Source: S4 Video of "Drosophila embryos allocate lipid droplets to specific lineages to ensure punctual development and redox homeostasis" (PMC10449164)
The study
The authors use fly mutants to change where lipid droplets (fat stores) end up in the early embryo, or how many the mother supplies, and test what this does to later development. Klar is a cofactor of the motors that move lipid droplets; earlier work showed that without it most droplets go to the inner yolk cell instead of the outer cell layer.

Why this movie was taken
It belongs to the hatching assays. Late embryos from a reciprocal cross are filmed: wild-type mothers x klar-/- fathers, and klar-/- mothers x wild-type fathers, so only the mother's contribution differs with respect to klar. Camera view without fluorescent markers. Four tiles: left column WT1 to WT4, right column Klar1 to Klar4, two embryos per tile; labels, in the opening frame only, give the mother's genotype. Individuals were hand-picked as examples. 25°C, 1 image per minute, 550 frames, just over 9 h. No printed clock or scale bar.

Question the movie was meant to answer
How does each embryo behave around the time of hatching, and does this depend on the mother's genotype?

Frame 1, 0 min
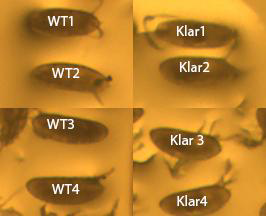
Eight Drosophila embryos are nearing the end of embryogenesis, each still sealed inside an eggshell made of an outer chorion and an inner vitelline membrane. All eight shells look closed and filled end to end by an opaque body. Paired dorsal appendages, visible on most eggs, mark the dorsal side of the head end, where the larva normally exits.

The embryo is a closed system for food: it builds a larva from maternal yolk and lipid droplets, exchanging mainly gas and water with the outside. In other work, droplets gather around the central yolk during cellularization and then spread back out to the periphery during gastrulation; without Klar this outward return fails and most stay with the central yolk (PMC3051913), which the midgut later encloses. Fat should therefore still be present but start out in the wrong compartment. Both crosses should give klar/+ embryos, so a difference would point to what the mother loaded or how the early egg was organised, although eight hand-picked individuals cannot measure its size.

In other work, late embryos show waves of muscle contraction, fill their tracheae with air, then tear the shell. None has hatched here. One still image cannot show movement, and tracheae and mouthparts are not resolved, so exact stage is uncertain; nothing yet clearly separates the two maternal groups.

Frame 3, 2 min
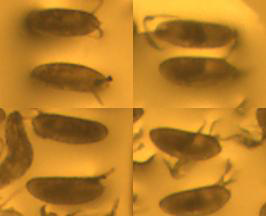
All eight embryos remain inside their shells, but those from klar-/- mothers hold an unusually compact dark mass in the trunk. Klar1 has a dense central band with paler tissue on either side, Klar2 and Klar3 are dark behind a sharp pale patch, and Klar4 is similar but weaker. WT1 and WT2 look mottled, and WT3 and WT4 more evenly dark. The mass is probably midgut packed with yolk and the droplets misrouted into the yolk cell, which block transmitted light. A younger stage, with yolk less divided by gut folding or less consumed, could look alike, and nothing here identifies lipid directly.

The labels had hidden this, so it did not arise in two minutes, and my earlier view that nothing separated the groups needs revising. The mass in Klar1 and the texture in WT1 shift slightly, perhaps from muscle twitches.

Beside WT3, a tapered, bent body that moves within a minute is probably an already hatched larva, not one of the eight.

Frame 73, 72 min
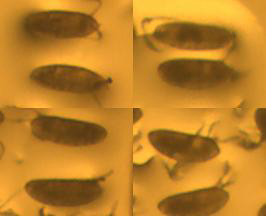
Inside the still-closed shells the embryos are moving in separate bouts, and the gut contents of those from klar-/- mothers are being rearranged; none of the eight has hatched. The body texture of WT1, WT2 and Klar2 shifts for two to five minutes roughly every 10 to 18 minutes, with calmer spells between. WT1 and WT2 sit side by side but move at different moments, so the bouts belong to each embryo. In other work, nerve-driven muscle activity comes in such rhythmic bursts in the hours before hatching (PMC11175612, PMC3631234). Finding them in Klar2 as well suggests that its neuromuscular system had already reached this late phase.

Klar1's dense band is still distinct at 37 min, then irregular by 60 min and broader by 72 min. Klar2's pale patch narrows from between 37 and 49 min and is faint by 72 min, and Klar4 evens out. Klar3 keeps a smaller pale patch. Body-wall bouts, with gut folding, probably push the yolk-filled midgut about, so the mass is not a fixed deposit. These embryos could still be somewhat younger or slower rather than only carrying more fat in the gut. Fading over an hour suggests redistribution more than consumption, though neither is measured.

The bent body beside WT3 has left by 3 min, confirming that it was a crawling larva.

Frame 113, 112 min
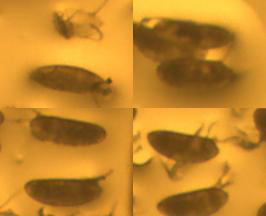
WT1 has hatched, the first of the eight to do so, and its exit took about three minutes. It still fills its shell at 103 min; at 104 min a pale projection appears beside the dorsal appendages, by 106 min the front lies past the appendages with the rear drawn in and the body outline lumpy, and at 107 min only a collapsed, nearly transparent remnant is left. The larva probably tore the shell at the head end with its mouth hooks and pushed out by body-wall contractions, though neither is resolved. The long wait and quick exit suit a late, switch-like behaviour. WT2 shows new material at its appendage-bearing end from 111 min, possibly a head emerging.

All four embryos from klar-/- mothers seem to remain inside. Klar1's central mass and Klar2's pale patch are again distinct, so I overstated their spreading: the gut contents probably shift back and forth. Klar1's trunk also begins to change more from minute to minute after about 100 min, probably because its muscles are more active.

The large body between Klar1 and Klar2 from 109 min is probably a visiting larva, like the one that passed WT3 at 99 min, and it obscures Klar1. One hatching cannot establish a maternal difference.

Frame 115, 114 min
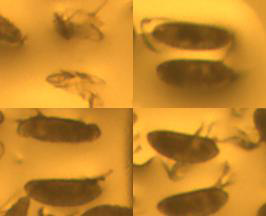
WT2 completes hatching and WT3 begins, so a larva can leave within a couple of minutes once its shell has opened. The material at WT2's appendage-bearing end was indeed the emerging head: at 113 min the front of the body is out and bent sharply beside the shell, and by 114 min only a crumpled, transparent case remains. WT3 pushes a blunt, pale front end past its appendages at 113 min and extends it further at 114 min, while its shell draws in at the rear.

Probably body-wall muscles squeeze the internal fluid forward, turning the body into a hydraulic piston that pulls the rear segments through the tear. A shell emptied this fast reflects an active exit, not collapse of a dying embryo.

WT4 and all four embryos from klar-/- mothers stay enclosed. The body over Klar1 has gone by 113 min, confirming a visitor, and Klar1's central dark mass persists. Clustered wild-type hatching fits a lag in the other group, but age matching remains unproven.

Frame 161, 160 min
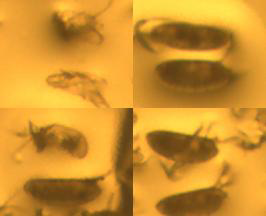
WT3 has finished hatching after a false start, so three of the four embryos from wild-type mothers are out, while WT4 and all four from klar-/- mothers stay enclosed. The front that was out at 114 min has slipped back by 115 min, and the body again fills its old outline. At 117 min the front pushes out once more and bends sharply to one side, at 118 min the whole body arches with the rear drawn in, at 119 min it is leaving past the appendages, and by 120 min only a bent, transparent case remains. The exit thus took about seven minutes, probably because the first squeeze did not carry the body past the tear and the muscles had to repeat it. Visiting larvae cross the head end at 116 and 118 min and may have disturbed it. The larva lying against the open end at 120 min is probably WT3. Dark material in the case persists to 160 min, so it is probably crumpled membrane or residue rather than living tissue.

WT4's wait weakens the idea of one tight wild-type cluster: siblings evidently reach the hatching switch at different times.

Klar1's central mass now looks divided into dark blocks separated by paler gaps, and its texture changes nearly every minute; Klar2's two pale patches become one faint one. Body-wall contractions, perhaps with gut constriction, probably keep shifting the yolk, so these embryos appear alive. A delay fits better than arrest, but neither is proven.

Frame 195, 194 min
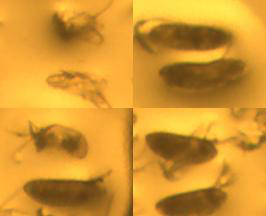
Klar2 appears to have started hatching, which would make it the first embryo from a klar-/- mother to do so. It keeps its closed oval through 190 min; at 191 min a paler bulge appears at the head end, at 192-193 min it swells past the old outline, and by 194 min it bends sideways while the opposite end has drawn inward. That matches WT3's exit: body-wall muscles are probably pushing the front through a tear while the rear follows. A larva brushed this embryo at 186-187 min, but it had gone before the bulge formed, so a visitor lying on the shell is unlikely; an emptied case would settle it. If it is hatching, the maternal defect does not block development or the hatching machinery in this individual, and delay fits better than arrest.

WT4's appendage-bearing end has looked blurred since about 128 min and sharpens again when visiting larvae pass at 131, 150 and 160 min, so the blur is probably optical rather than an opening shell. Its trunk texture changes more from minute to minute than in the first 100 minutes, so WT4 is probably alive and active. Klar1 still shows dark blocks split by shifting pale gaps, consistent with continuing body-wall or gut movement. Klar3 and Klar4 stay enclosed, with only their contents varying.

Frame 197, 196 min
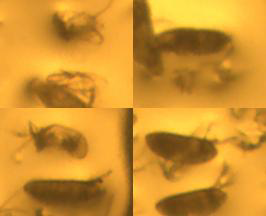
Klar2 has hatched, the first embryo from a klar-/- mother to do so. At 195 min its front has swung to the other side and stretched well beyond the shell while its rear is still inside, and by 196 min only a faint, crumpled case remains, which settles my doubt about a visitor. Counted from the first bulge at 191 min, the exit took about five minutes: longer than the three minutes of WT1 and WT2, but shorter than the seven of WT3. Body-wall muscles probably drove this bending and lengthening, pulling the rear through the tear.

In this individual, then, the mother's lack of Klar did not prevent a working larva, and its exit falls within the range of the embryos from wild-type mothers. Any effect would more likely lie in when hatching starts, and Klar2 still hatched before WT4, so the groups overlap.

The large dark body now against one end of Klar1 may be Klar2 or a visitor, since its path was not captured. Klar1 is slightly displaced, probably nudged, and not hatching. Another larva crosses WT2's empty case. WT4, Klar3 and Klar4 stay enclosed.

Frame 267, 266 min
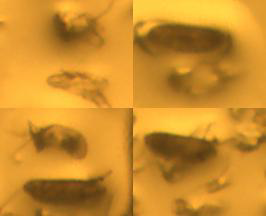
Klar4 has hatched, so two of the four embryos from klar-/- mothers are now out, against three of four from wild-type mothers. It is closed at 214 min; at 215 min its head end bulges, at 216 min a blunt front is past the base of the appendages, from 217 to 220 min the body slides and tilts out with the rear drawn in, and at 221 min only a crumpled case and its appendages remain. Body-wall muscles probably drove this six-minute exit as in Klar2, so a second larva without maternal Klar could complete hatching.

Klar1 changes behaviour without leaving. Its trunk shifts almost every minute, with a dent forming and smoothing at mid-body, until about 242 min; then it becomes much quieter, with only isolated shifts, and its pale gaps fade. Its muscles have probably become less active, from exhaustion, rest or failing condition, though weak movement would be hard to see. The loop at its head end is its dorsal appendages, present throughout.

Klar3 does the opposite: after about 235 min its pale patch changes position more often, so it is probably moving more strongly. WT4 also keeps shifting inside its shell, which makes death unlikely; the larva beside it at 208 min was a visitor. All three stay enclosed.

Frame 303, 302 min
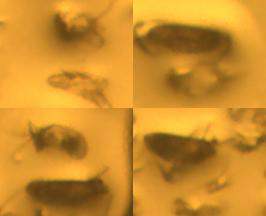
WT4 has probably begun to hatch, the last embryo from a wild-type mother to do so. It keeps one outline through 301 min, but by 302 min its rear has drawn in while a dark, blunt front pushes out beneath the appendages. The appendages tip up and back as the body moves forward, so the front of the shell is probably lifting; a nudge from a visitor should have carried shell and appendages together. Body-wall muscles are probably driving the larva against the tear, as in WT3. WT4 shifted inside its shell throughout the wait, so the late push comes from an embryo that was already active rather than one just starting to move.

Klar1 and Klar3 remain enclosed without a forward push. Klar3's pale patches change position nearly every minute, far more than anything in the empty cases nearby, so it is almost certainly alive. Klar1 stays much quieter than before about 242 min, with only occasional shifts, for example around 300 and 306 min. They would be the last two, but WT4's lateness again shows the groups overlap.

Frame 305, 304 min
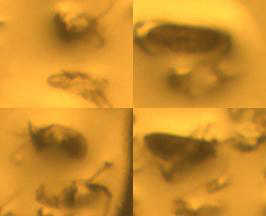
WT4 has hatched, completing the wild-type-mother group, and once its push began it left within about two minutes. At 303 min its body arches and stretches well past the old outline, with the front curled down beyond the shell and the appendages carried upright on the displaced lid. By 304 min the body is gone from a torn, see-through case. A dark curved piece still hangs at the open end, probably a flap of the shell, though the tail of the departing larva cannot be excluded. Body-wall muscles probably bent and lengthened the larva, drawing its rear through the tear, as in the earlier exits. The long variable step is the wait: the six exits took about two to seven minutes, and the two from klar-/- mothers, five and six minutes, fall inside that range.

WT3's empty case and the surface below it darken together at 304 min, just as WT4 leaves. The departing larva may have tilted or wetted the old case, or may be lying beneath it.

Klar1 and Klar3 remain enclosed without a visible push. The count is four of four against two of four, but Klar2 and Klar4 both preceded WT4, so timing overlaps and these hand-picked examples cannot establish a delay.

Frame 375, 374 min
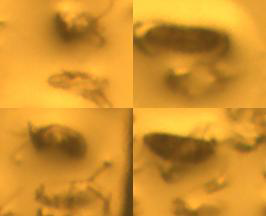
Klar1 and Klar3 remain in their shells for another 70 minutes, and neither makes the forward push that preceded every completed exit. Klar3 is still active: its pale patch is near the appendage-bearing end at 339 min, faint at 350 min, small at 362 min and broad at 374 min, and most one-minute intervals bring a shift, while the empty case beside it shows none. Klar1 is quieter, with long still spells, but its contents shift more often after about 360 min. Body-wall contraction, perhaps with gut movement, could do this, so both are probably alive; a long wait or entrapment fits better than death. Two of four embryos from klar-/- mothers are still enclosed after all four wild-type-mother embryos have left, but the examples were hand-picked.

The dark, curved piece at the open end of WT4's case hardly moves from 304 to 307 min, then drops to thin strands within a minute at 308 min. It was probably a flap of shell that settled, since a departing larva should not sit still for minutes.

WT3's case stays dark throughout without moving, no more than the other empty cases do. It was therefore probably shifted or wetted when WT4 left; a larva resting there should show some movement.

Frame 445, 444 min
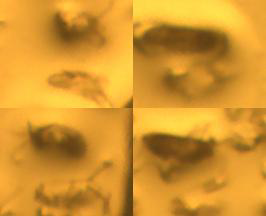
Klar1 has become active again, yet it and Klar3 are still enclosed 140 minutes after WT4 left, and neither makes the push that carried the other six out within minutes. Klar1's trunk now shifts in nearly half of the one-minute intervals, about twice as often as in the previous 70 minutes, and its upper outline is notched at 409 and 432 min but smoother in between. Klar3's pale patch is sharply bordered by dark material toward the appendages at 386 min, broadens by 409 min, nearly disappears at 432 min and partly returns by 444 min. The empty cases in the same views hardly change, so these are real movements, probably body-wall contractions with some gut movement. Klar1's long quiet period was therefore not death.

Muscle activity thus continues without an exit. The missing step could be the hatching trigger, the tearing of the shell or enough force to open it; none is visible here. A larva brushed past Klar1 at 404 min and set off no push, although Klar1's movements were already picking up before then. Delay and entrapment both remain possible.

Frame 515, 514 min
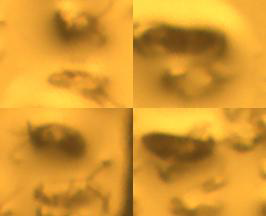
Klar1 and Klar3 are probably still alive and contracting inside their shells, yet neither makes the forward push that preceded the other six exits, now 210 minutes after WT4 left. Klar3's pale area shrinks by 467 min, returns as a compact spot toward the appendages at 479 min, vanishes by 502 min and is back at 514 min. Klar1's upper outline is dented near mid-body at 479 and 491 min and smoother at 502 min; by 514 min one end has paled while dark material fills the rest of the trunk.

Such reversals are easier to explain by gut movement or body-wall contraction than by decay, which should run one way, though blur limits this. The muscles therefore seem able to move the contents without opening the shell. A missing trigger, failed tearing or too little force could each explain that, so delay and entrapment stay open for these two.

The six emptied cases show no new hatching-related change.

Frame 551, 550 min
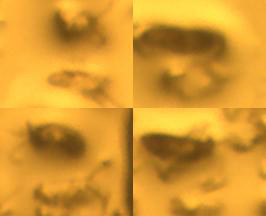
Klar1 and Klar3 end the movie unhatched, about four hours after WT4 left, but probably still moving inside their shells. Klar1's end that was pale at 514 min is dark again by 520 min, and its upper outline is smooth at 520, dented at 526, smoother at 532 and dented again at 544 min. Body-wall contractions, perhaps with gut movement, would explain this reversal better than decay, though blur limits the reading. Klar3's pale area shifts and stretches through mid-body around 532-544 min, then shrinks to a faint spot. Neither larva pushes forward.

Muscle activity therefore probably persists without a successful exit, whether from a missing trigger, failed tearing or weak force. The final count is four of four hatched from wild-type mothers against two of four from klar-/- mothers. This fits a maternal effect on hatching onset, but Klar2 and Klar4 both preceded WT4, the examples were hand-picked, and filming stops before the last two embryos' fate is known.

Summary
Each embryo builds a larva from maternal yolk and fat inside a closed shell. It then waits, moving in bouts, and finally leaves in a short, forceful act. Body-wall muscles probably push the front through a tear at the head end and draw the rear after it; mouth hooks probably make the tear, but were not resolved.

All eight embryos were enclosed at the start. Among those from wild-type mothers, WT1 left at 104-107 min, WT2 at 111-114 min, WT3 at 113-120 min after slipping back once, and WT4 only at 302-304 min. Among those from klar-/- mothers, Klar2 left at 191-196 min and Klar4 at 215-221 min. Klar1 and Klar3 were still enclosed at 550 min.

Embryos from klar-/- mothers showed dark trunk contents with pale patches, probably yolk-filled gut, which shifted back and forth over hours. Klar1 was very active until about 242 min, then quiet, then active again from roughly 360-400 min. Klar3 was most active from about 235 min and weaker by the end. Both changed more than the empty cases to the last frames, so they were very probably alive without exiting.

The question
The movie answers this partly. Every embryo that hatched did so by an exit of about two to seven minutes after a long wait, whatever its mother's genotype. All four embryos from wild-type mothers hatched (shell empty at 107, 114, 120 and 304 min), against two of four from klar-/- mothers (196 and 221 min), with Klar1 and Klar3 enclosed at 550 min. Because zygotic klar genotype should match in both crosses, the pattern fits later or less reliable hatching when the mother lacks Klar. However, Klar2 and Klar4 preceded WT4, age matching is not shown, and the examples were hand-picked. The movie cannot establish the size of a delay, show whether the last two would hatch, or tell whether droplet position is the cause, since Klar also serves other transport (PMC3573039).

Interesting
1. The wait varied by hours, while the exits lasted 2, 3, 3 and 7 min for embryos from wild-type mothers and 5 and 6 min for those from klar-/- mothers. Maternal Klar may affect readiness or the trigger more than the exit movement. Moderately sure, with only six exits. Test: time many embryos from a fixed earlier stage, such as cellularization, and score first muscle waves, tracheal filling, tearing and exit separately.

2. Movement did not guarantee hatching. WT1, WT2 and Klar2 all moved in bouts roughly every 10-18 min in the first 70 minutes, like the rhythmic bursts known before hatching (PMC11175612), yet Klar2 left over an hour after the other two; Klar1 and Klar3 moved for hours without pushing forward. They could lack a trigger, tearing ability or force. Fairly sure of the movement, unsure of the cause. Test: image muscle calcium and mouth hooks at high speed, and remove the shell by hand to see whether the larvae crawl and survive.

3. Dark trunk contents with sharp pale patches were more marked in embryos from klar-/- mothers. They could reflect fat-rich yolk in the gut, since droplets scatter light (PMC3051913), slower yolk use or younger age. The appearance is fairly clear; its cause is not. Test: label lipid, yolk and gut in stage-matched embryos, and measure stored fat over time.

